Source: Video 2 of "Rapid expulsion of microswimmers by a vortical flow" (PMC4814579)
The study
The authors place a nickel microparticle in a hanging drop of swimming Bacillus subtilis (strain 1085), spin it with a rotating magnetic field to make a vortex in the fluid, and track the positions and orientations of the bacteria. They compare the data with a mathematical model of swimmers in a flow.

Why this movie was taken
It is the basic experiment with a single particle and live, motile bacteria at low concentration. The black object is the nickel particle (radius about 30 µm); the small thin rods are bacteria. There is no fluorescent marker. Bacteria were imaged about 0–5 µm above the drop surface. The particle is spun at 20 Hz and the rotation is later stopped; the times of switching are not given. Single panel, 600 × 600 pixels, no printed clock or scale bar. This is the real-time version of Movie 1, which is sped up 10 times; the file has about 499 distinct images in 4983 frames, so many frames are repeats.

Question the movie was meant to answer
How are swimming bacteria positioned and oriented around the particle before, during and after its rotation, and does this change over time?

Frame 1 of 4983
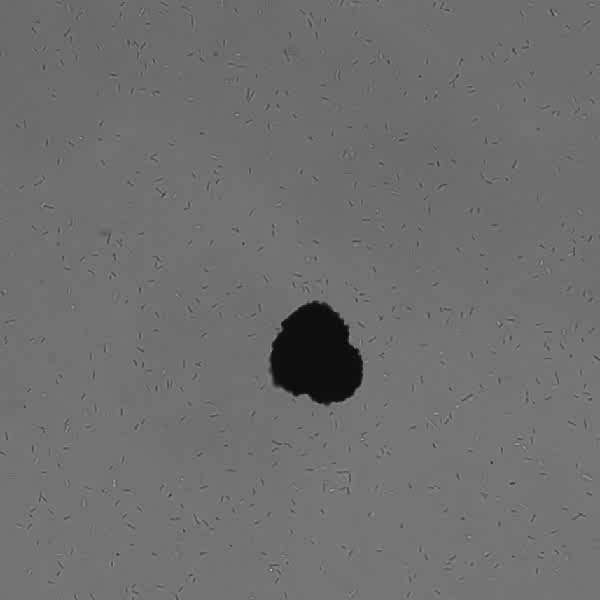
Each *Bacillus subtilis* cell is a self-propelled rod, driven by flagella too thin to see here. In other work, rotary motors powered by ion flow across the membrane turn these flagella, which bundle behind the cell and push it at tens of micrometres per second, with tumbles that reset its heading. The cells need oxygen to swim vigorously, and the nearby air surface of the hanging drop probably supplies it.

The nickel particle, about 60 µm across and many cell lengths wide, is the stirrer. Spinning it should drag fluid into a vortex whose shear is strongest near its surface. Flow carries a swimmer along, but shear also turns an elongated body, so it can change where the cell's own propulsion takes it. The experiment asks whether that coupling redistributes and aligns the cells, against the randomising effect of tumbling and rotational noise.

For now the population looks close to unstructured: rods lie scattered through the field at mixed angles, some right beside the particle, with no obvious ring, cleared zone or shared alignment around it. The particle's sharp, lobed outline fits a stationary stirrer, but one frame cannot prove that it is still, or show which cells are swimming.

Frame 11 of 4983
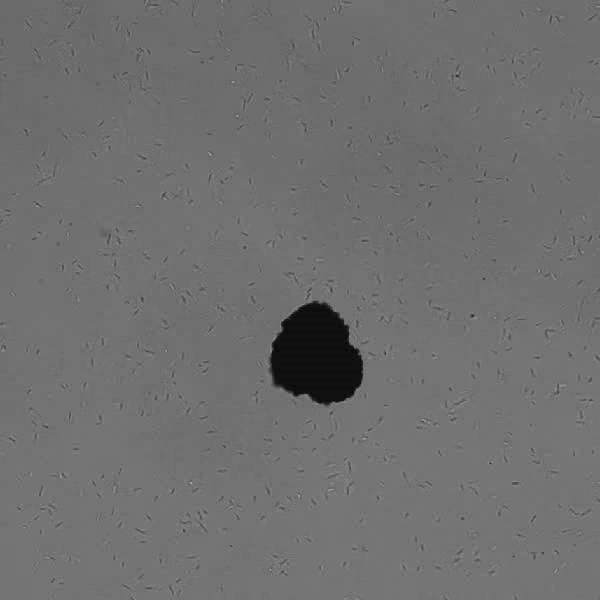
The bacteria are rearranging while the particle stays still, so this looks like the resting state before stirring. The particle keeps the same lobed outline, orientation and sharp edge. A 20 Hz spin sampled at matching phase could mimic that, but the cells show no circular pattern around it either.

Most rods occupy new places and headings, and many cannot be matched to their earlier positions. Because the particle has not shifted and the rods show no shared direction of displacement, independent swimming explains this better than bulk drift; Brownian motion alone would probably move bodies this size too little. Some rods may also have entered or left the thin focal layer.

This mixing does not change the overall distribution: cells still lie close to the particle on several sides, at mixed angles, with no ring or cleared zone. Without imposed shear, self-propulsion and random reorientation probably keep the suspension nearly uniform, giving the baseline for judging the vortex.

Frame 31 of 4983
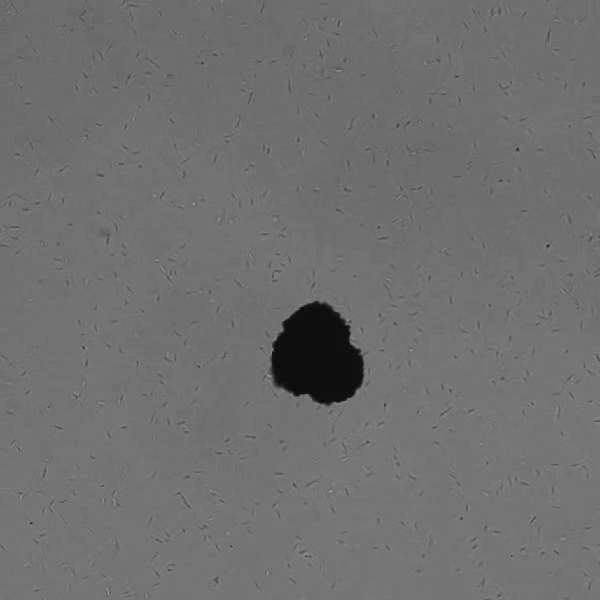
The bacteria are still in the unstirred state, and the suspension turns over without gaining structure. The particle keeps its orientation and sharp outline, while most rods again occupy new positions at mixed angles with no common direction of displacement, which supports independent swimming rather than a shared current.

The small gatherings of rods above the particle change in position and membership, so they look like chance encounters rather than stable groups. A few cells appear as compact dark dots instead of rods; these are probably tilted or seen end-on, which would fit three-dimensional swimming into and out of the thin focal layer.

Cells remain close to the particle on several sides but form no dense coat on it. Averaged over the images before stirring, rods right beside it are about 1.4 times as common as farther away. In other work, swimmers often collect at solid walls; here any such trapping is weak, perhaps because the curved surface lets cells swim away. A ring or cleared zone appearing later would therefore stand out from this baseline.

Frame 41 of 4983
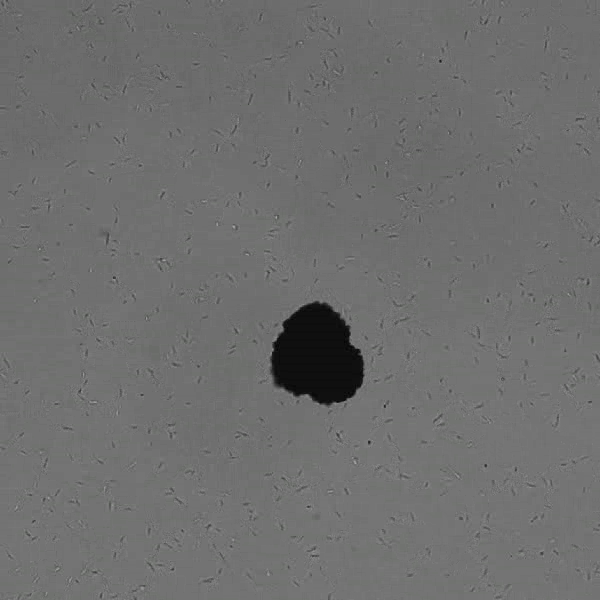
The bacteria are still swimming in unstirred fluid, and this interval adds evidence that the fluid itself is at rest. Most rods have new positions and headings, yet a minority stay put, including several isolated, steeply angled rods well above the particle and one beside the out-of-focus smudge to its left. A current would have carried these along too, so the displacement of their neighbours is best explained by self-propulsion. The stationary rods are probably non-motile cells or cells held at the drop surface, although video compression could also leave faint copies of old positions.

The mobile cells are replaced in one step between distinct images, too far apart to follow individual runs or tumbles. The particle keeps its orientation, and rods remain near its edge at mixed angles, with no ring or depleted zone. The seemingly denser texture around many rods is probably compression, not more cells.

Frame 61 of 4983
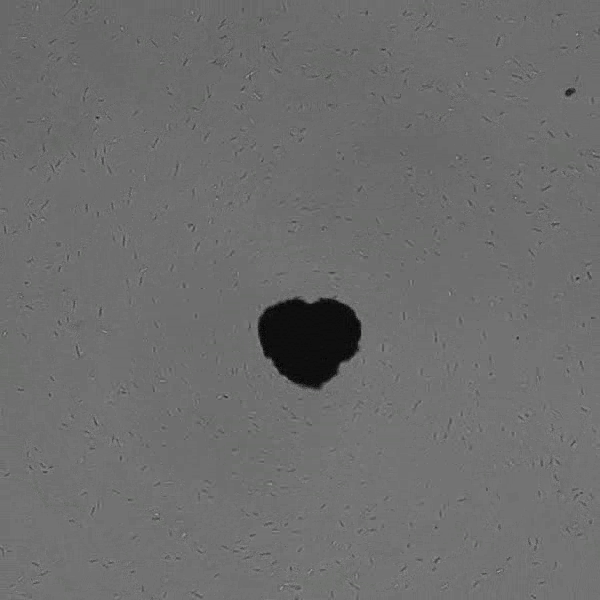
The particle has started turning, and the bacteria are now in a vortex that is beginning to orient them. Its lobed outline has turned to a new orientation, shifted slightly and softened at the edge, although repeated sampling at the same phase could hide continuous rotation. A dark speck entering at the upper right moves along a counterclockwise arc, as does the faint smudge on the opposite side, so fluid is circulating far from the particle.

Where headings were mixed before, many rods now lie tangentially: roughly horizontal above the particle and upright on both flanks. Shear rotates an elongated body unevenly, quickly when it lies across the flow and slowly when along it, so rods spend more time aligned. This probably needs little swimming, which would explain its rapid appearance. Motion blur near the particle may exaggerate the alignment and make cells fainter, so I would not yet call that area depleted. Redistribution by swimming should take longer.

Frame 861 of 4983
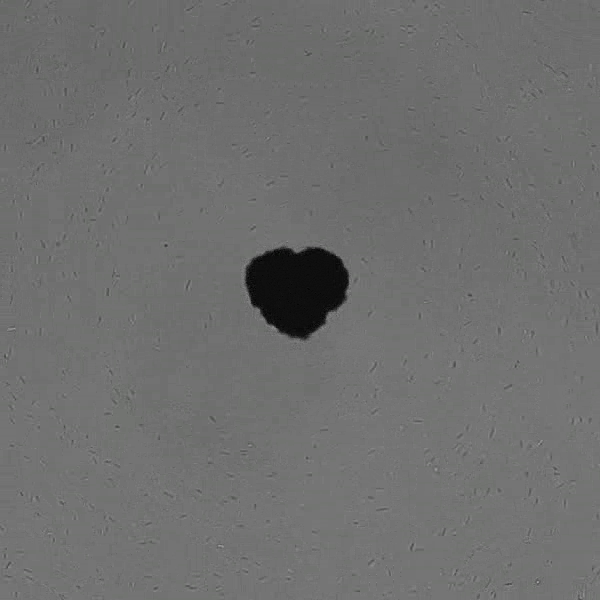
The vortex has now thinned the bacteria around the spinning particle, a slower redistribution that followed alignment. Tangential order spread to the edge of the view within roughly fifty frames of onset, when rods were still common near the particle. Averaged over neighbouring images, rods within about one particle diameter are now only about two fifths as dense as those farther out. Some remaining rods there are sharp, so motion blur cannot explain the whole gap, though it may still hide the fastest cells at the edge.

Farther out, many rods still lie roughly along the circular streamlines, and a drifting speck confirms that counterclockwise flow continues; the particle's unchanged outline is therefore probably same-phase sampling.

The likely cause is swimming coupled to shear: a tangentially held cell pushes straight ahead while the streamline curves away, carrying it outward. Inertial flinging should be negligible for such small, nearly neutrally buoyant cells. Secondary flow alone is unlikely: in the study's movie of killed cells, stirred at half this rate, rods align but are only about a quarter sparser near the particle. The particle drifted a little over one radius early on and then held its place; the sparse zone surrounds its new position, so clearing appears tied to the vortex.

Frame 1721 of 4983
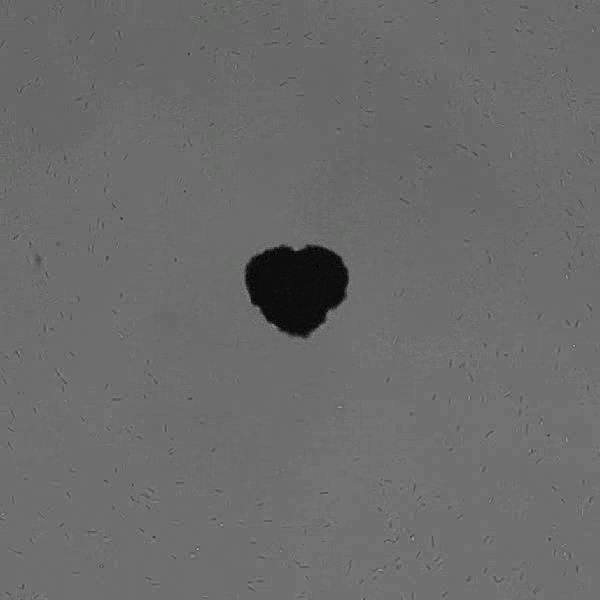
The vortex is still expelling bacteria from the zone around the particle, which has emptied much further. Averaged over neighbouring images, rods within about one particle diameter of the edge have fallen from about two fifths to about one seventh of the density farther out, and the ring just beyond has also thinned. The rods that remained just above the particle and close to its flanks are now nearly all gone. Farther out rods are still common, though somewhat fewer, so general fading or cell loss does not explain the gap. Contrast flickers enough between images that I would not trust counts from any single one.

The particle has kept its place, and a drifting fleck still moves counterclockwise far from it, so the pattern has deepened under sustained stirring. A few rods still appear inside the zone, then vanish or move on. This suggests continued exchange: tumbles and noise probably return some cells inward while shear-guided swimming carries more of them out. Outer rods still tend to lie tangentially, with scatter, and form no sharp ring; expelled cells probably spread into the larger outer area or out of the view. Slow secondary flow may still contribute.

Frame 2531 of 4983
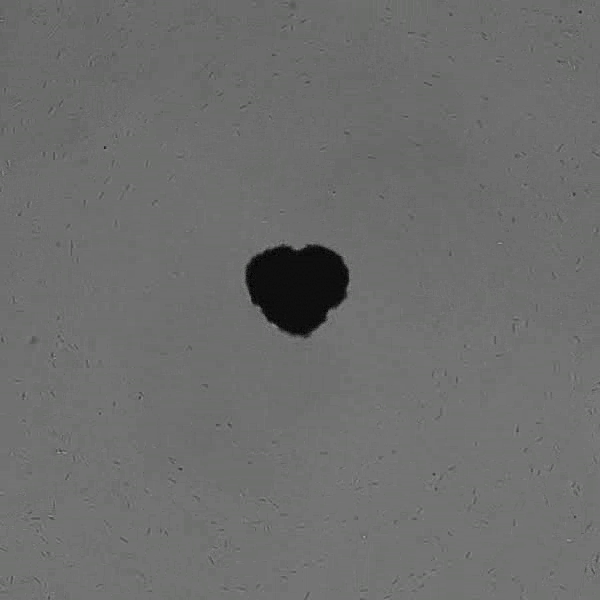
The vortex is still holding the bacteria in a depleted state, with no clear further widening, so the clearing has probably come close to a steady balance. Only a few rods appear within about one particle diameter of the edge, while cells remain common farther out. Outer rods still lean along the circular streamlines, steep on the flanks and slanted between, with the scatter expected from tumbling and rotational noise. Contrast changes so much between neighbouring images that single counts mislead, but averaged over many images the outer rods have become slightly fewer, by roughly a tenth. Cells are probably still spreading out of the view or out of the thin focal layer, though the movie cannot tell which.

An out-of-focus speck swept counterclockwise from above the particle to its flank at a nearly constant distance from the centre. The flow thus shows no strong outward transport there, which favours swimming across streamlines as the cause of depletion. The speck is far out, at another depth and followed only briefly, so slow secondary flow near the particle is not excluded.

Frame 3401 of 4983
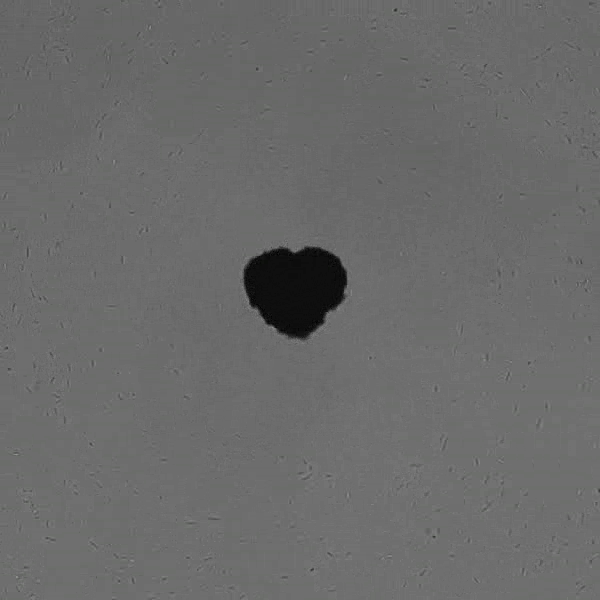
The vortex still holds the bacteria in the depleted, aligned state, with no change larger than the contrast flicker between images. Only isolated rods appear within about one particle diameter of the edge, and the clearing has not visibly widened, which strengthens the case for a near-steady balance. Rods outside it still follow the circular streamlines: steep on the flanks and slanted in opposite senses above-left and below-left of the particle, with misaligned cells among them. A dark speck moving counterclockwise far out shows the fluid is still being stirred.

The clearing probably stops growing because shear weakens with distance: near the particle it outpaces tumbling and rotational noise, whereas farther out reorientation increasingly competes and cells spread back inward. Flow now carries every cell, so motility cannot be judged directly. Stopping the particle would be the test, since motile cells should lose alignment and refill the gap.

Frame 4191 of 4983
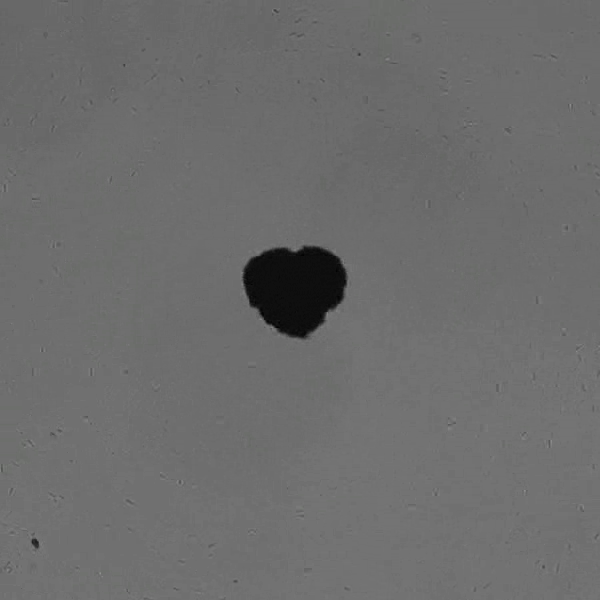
The vortex still keeps the bacteria depleted and aligned, with no change in the pattern over this long interval. The fluid is still circulating: a dark fleck far from the particle moves counterclockwise at a nearly constant distance from the centre, so the release from stirring has not begun. Isolated rods on the flanks stand upright, and one below the particle lies nearly horizontal, both along the streamlines. The current image shows fewer rods, but neighbouring images regain many in the outer region, so this sudden drop is contrast flicker. Averaged over many images, outer rods have still become slowly fewer while the gap has kept its relative depth, so cells may be leaving the thin focal layer or the view.

Persistence alone does not prove that the cells are still swimming. Brownian motion would probably take hours to refill a gap this wide, so even cells that had stopped swimming could leave it open. The occasional rods inside the gap, including one briefly close beneath the particle, fit continued exchange by motile cells, though slow secondary flow could also bring them in.

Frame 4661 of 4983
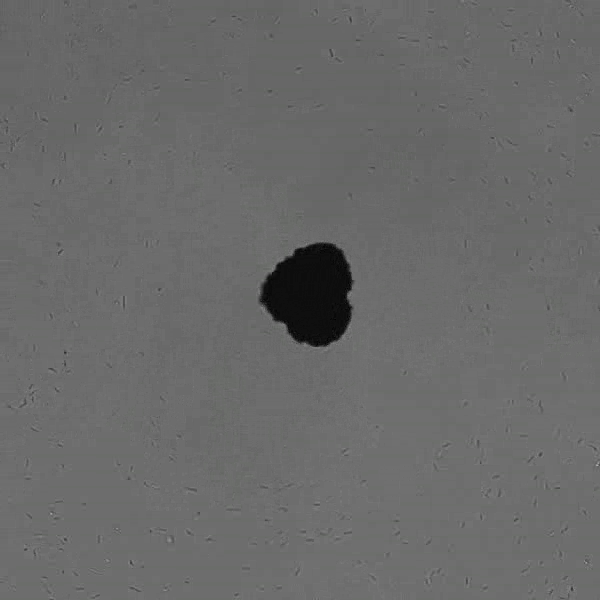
The vortex appears to be ending, and the cleared zone it made is still open. Fluid was circulating until just before this image: a dark fleck far from the particle moved counterclockwise at steady speed until it left the field. The particle's quarter-turn since the last note fits a changed sampling phase. Now, in a single step, the particle has jumped by a small fraction of its diameter and its edge looks crisper, the reverse of the change at onset. The magnetic drive has probably just stopped, though one image cannot prove it.

At this scale viscosity should stop the flow within a fraction of a second, but cells must swim to refill the gap, so its survival is expected. Only isolated rods lie within about one diameter. Many rods below the particle still lie roughly tangentially, while others farther out are scattered, perhaps beginning to lose alignment. The apparent rise in cell number is within the contrast flicker, so it does not show recovery.

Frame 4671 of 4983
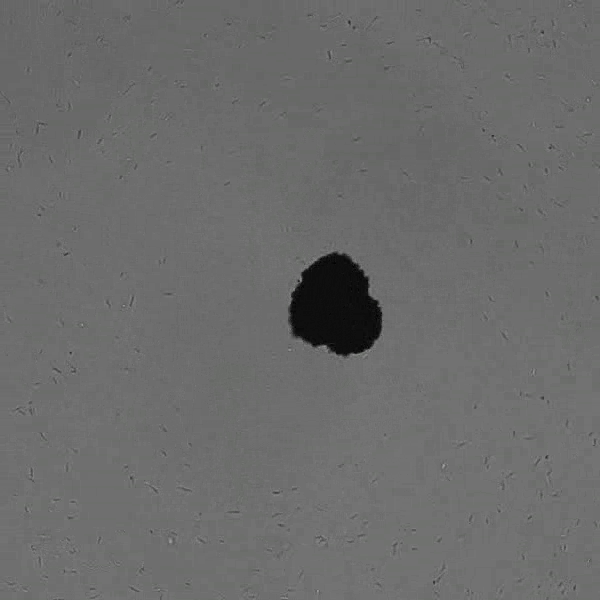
The vortex seems to have collapsed, leaving the bacteria in almost still fluid with the cleared zone still open. The particle jumps by about a third of its diameter and takes up the orientation it had before stirring, so it had not come to rest in the last image. The cells are far too sparse to push it this far; probably the changing magnetic field, or settling in the curved drop, moved it.

Several rods well below the particle keep almost the same place and angle, although circulation should have carried them along. This fits stopped flow, with compression copies as the alternative. The gap did not follow the particle: it is now wider on the left flank than on the right, so it is a property of where the cells are, and only swimming can refill it. Many rods below still lie roughly tangentially, with others mixed, as expected if alignment fades through tumbling and rotational noise. The outer edge of the gap has not yet moved in. Two or three rods have appeared right against the upper and left edge of the particle, where almost none were seen during stirring; these could be cells leaving its surface, but they are too few to tell.

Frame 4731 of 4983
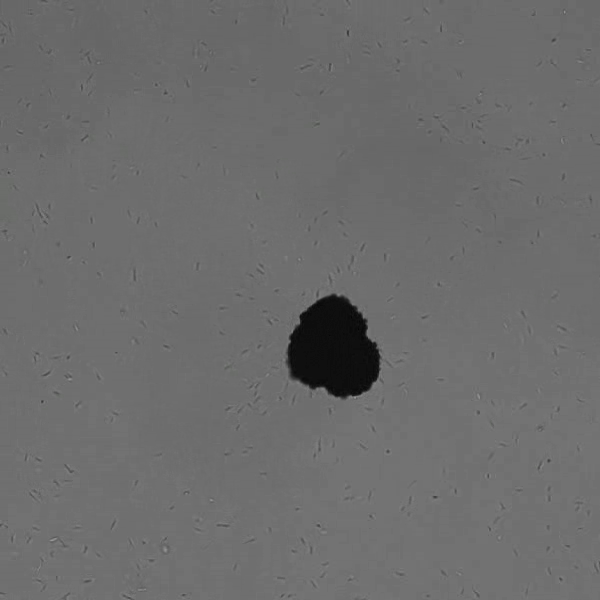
Bacteria that the spinning particle had been holding are now swimming away from it, so the gap is being refilled from the inside as well. Rods first appear right at the particle's edge, many pointing outward like spokes, then spread step by step into a loose halo up to about one particle diameter wide, densest above and on the left. They leave in nearly all directions, including ahead of the sliding particle, which favours swimming over passive shedding.

The vortex has ended: the particle keeps its orientation while sliding ever more slowly, probably toward the drop's lowest point, and distant specks nearly hold still.

This corrects my picture of a gap reaching the particle and refilled only from outside: a reservoir lay on or behind the opaque particle. Strong shear or near-surface flow probably trapped these cells, though the movie does not show how. Their escape shows they stayed motile. Outer rods now lie at mixed angles, so alignment has largely faded, while the right flank remains sparse.

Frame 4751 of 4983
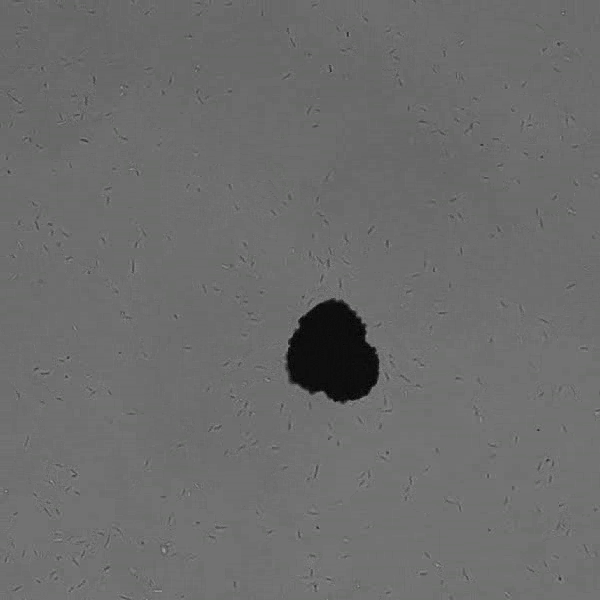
The bacteria freed from the particle keep spreading, and the gap is now being refilled on its slowest side too. On the right flank, which I called sparse, several rods appear close to the edge and then farther out over two successive images, so release there probably lagged behind the left and top. Above the particle and to its left, the halo is looser as cells move apart, but many of its rods still point away from the particle. Most freed cells therefore probably keep the outward heading they left with; tumbling and rotational noise have only begun to loosen it, most visibly among the new arrivals on the right.

A sparser band still separates the halo from the outer population, especially above and to the left, so mixing is incomplete. The fluid is essentially still: a few isolated rods far above and left hold their place and angle while most others move, which leaves swimming as the carrier. The particle only creeps on in the same direction without turning. Compression texture around the rods makes exact counts unreliable.

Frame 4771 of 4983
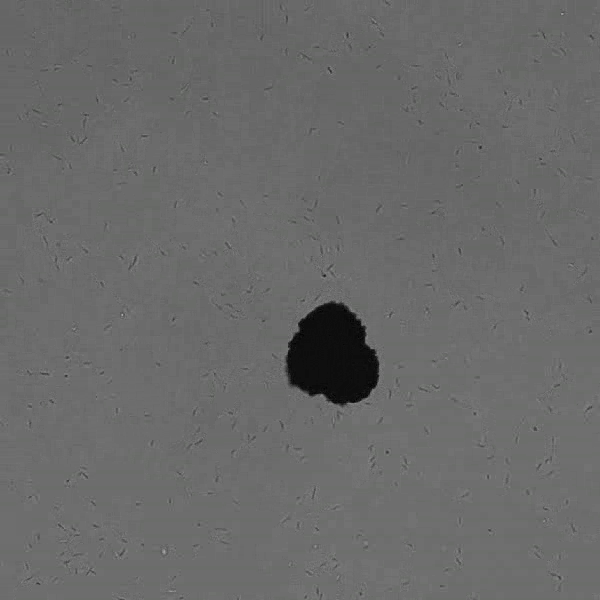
The bacteria released from the particle are now mixing into the surrounding population, and fresh release seems to be tapering off. Fewer rods sit right against the edge than when the halo formed, although a few still lie just below it. On the right flank, the group near the edge thins as rods appear farther out. Above and to the left, the halo breaks into loose patches at mixed angles, and rods now occupy parts of the sparser band on the left. The area well above the particle is still thin, so mixing is not complete.

Self-propulsion remains the carrier: below the particle, one upright rod advances along its own long axis in two similar steps, while a dark dot nearby holds its place. The particle creeps only slightly. With no shear to hold or steer them, the cells probably spread as a random walk, fast over short distances but slower across the remaining gap.

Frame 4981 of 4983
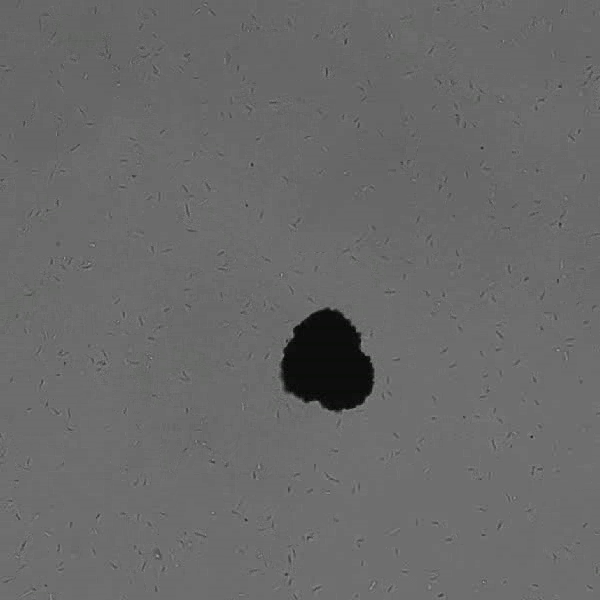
The bacteria have returned to something close to the unstirred state: the halo of released cells has dispersed, and the sparse band around it has largely filled. Rods now occupy the region well above the particle, which was still thin in the last note. They lie at mixed angles on all sides, with no ring, spokes or tangential alignment. A few rods still appear near the edge, about as dense as elsewhere, but no fresh burst leaves it, so the trapped reservoir has probably emptied.

The particle keeps its orientation and creeps only slightly, while rods keep changing places, so swimming and random reorientation remain the likely mixers. Patchiness persists, but the patches shift between images, much like the chance gatherings before stirring.

Both the depletion and the alignment therefore needed sustained shear, and the pattern left no visible lasting trace. The number of cells has not recovered, however: roughly a quarter fewer rods are visible across the outer field than before stirring. They may have left the thin focal layer or the view during the vortex, though contrast flicker makes the size of this loss uncertain.

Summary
Bacillus subtilis* cells are self-propelled rods whose positions depend on swimming, reorientation and, during stirring, shear. Before stirring (frames 1–41), they mixed at scattered angles, only about 1.4 times denser beside the still particle than elsewhere. By frame 61 the particle was spinning, and rods near it already lay along the circular streamlines; this order reached the edge of the view by about frame 110. Thinning was slower: within one particle diameter, rods fell to about two fifths of the outer density by frame 861 and about one seventh by 1721, then changed little through 4191, probably because outward swimming across curved streamlines balanced return by tumbling and noise. Outer rods also became slowly fewer. The particle shifted early, then held its place; its abrupt change of outline near frame 4320 is probably changed sampling phase.

Rotation ended around frames 4661–4671, with the gap still open. By 4731, cells were streaming outward from the particle, revealing a hidden reservoir, while outer alignment had largely faded. By 4981 the released cells had dispersed, the gap had filled and angles were mixed again. No clock is printed, but in the companion version (Movie 1) the phase steps of the 20 Hz spin fit about 30 images per second, which gives swimming near 20 µm/s and puts the outward burst within about 2 s of the stop.

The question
Before rotation, bacteria were scattered at mixed angles, including beside the particle (frames 1–41). During rotation, they lay tangentially (61) and a sparse zone formed around the particle (861) and deepened (1721), then persisted (to 4191), with cells common farther out. After rotation, the gap briefly survived (4671), cells left the particle like spokes (4731), kept those headings at first (4751), then lost them and mixed (4771–4981). So the pattern clearly changes with time and is largely reversible, although roughly a quarter fewer rods are visible at the end than at the start.

The movie answers the question clearly for this sequence. Contrast flicker, compression, blur and the thin focal layer limit density and alignment profiles to averages over many images, and the opaque particle hides any accumulation during spinning. The mechanism needs the control: in the study's killed-cell movie, stirred at 10 Hz, rods align strongly near the particle but are only about a quarter sparser there. Alignment therefore needs no swimming, while strong depletion probably does; secondary flow alone is unlikely, though the slower spin keeps the comparison imperfect.

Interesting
First, the outward burst at frame 4731 shows that live cells had stayed at the particle during stirring and still swam at about their earlier speed; the caption of Movie 1 also reports a small trapped fraction. I am confident of the release, but not of where or how they were held. Imaging at several depths, a transparent stirrer and non-motile mutants would separate shear trapping from secondary flow.

Second, release seemed to start above and left of the particle and lag on the right (4731–4751). The lobed shape or the sliding motion might shelter or shed cells unevenly. My confidence is low, from one event; repeated stops with round and lobed particles, tracking each cell's departure, would test it.

Third, a minority of rods held their place while neighbours moved, before stirring (41) and after it (4751). In Movie 1, about one in twenty tracked objects stayed fixed before stirring, many for more than forty consecutive images, so I am fairly sure most are real and not compression copies. They could be non-motile or stuck at the air surface. Flagellar and viability stains would distinguish these, and show whether stirring changes the motile fraction.

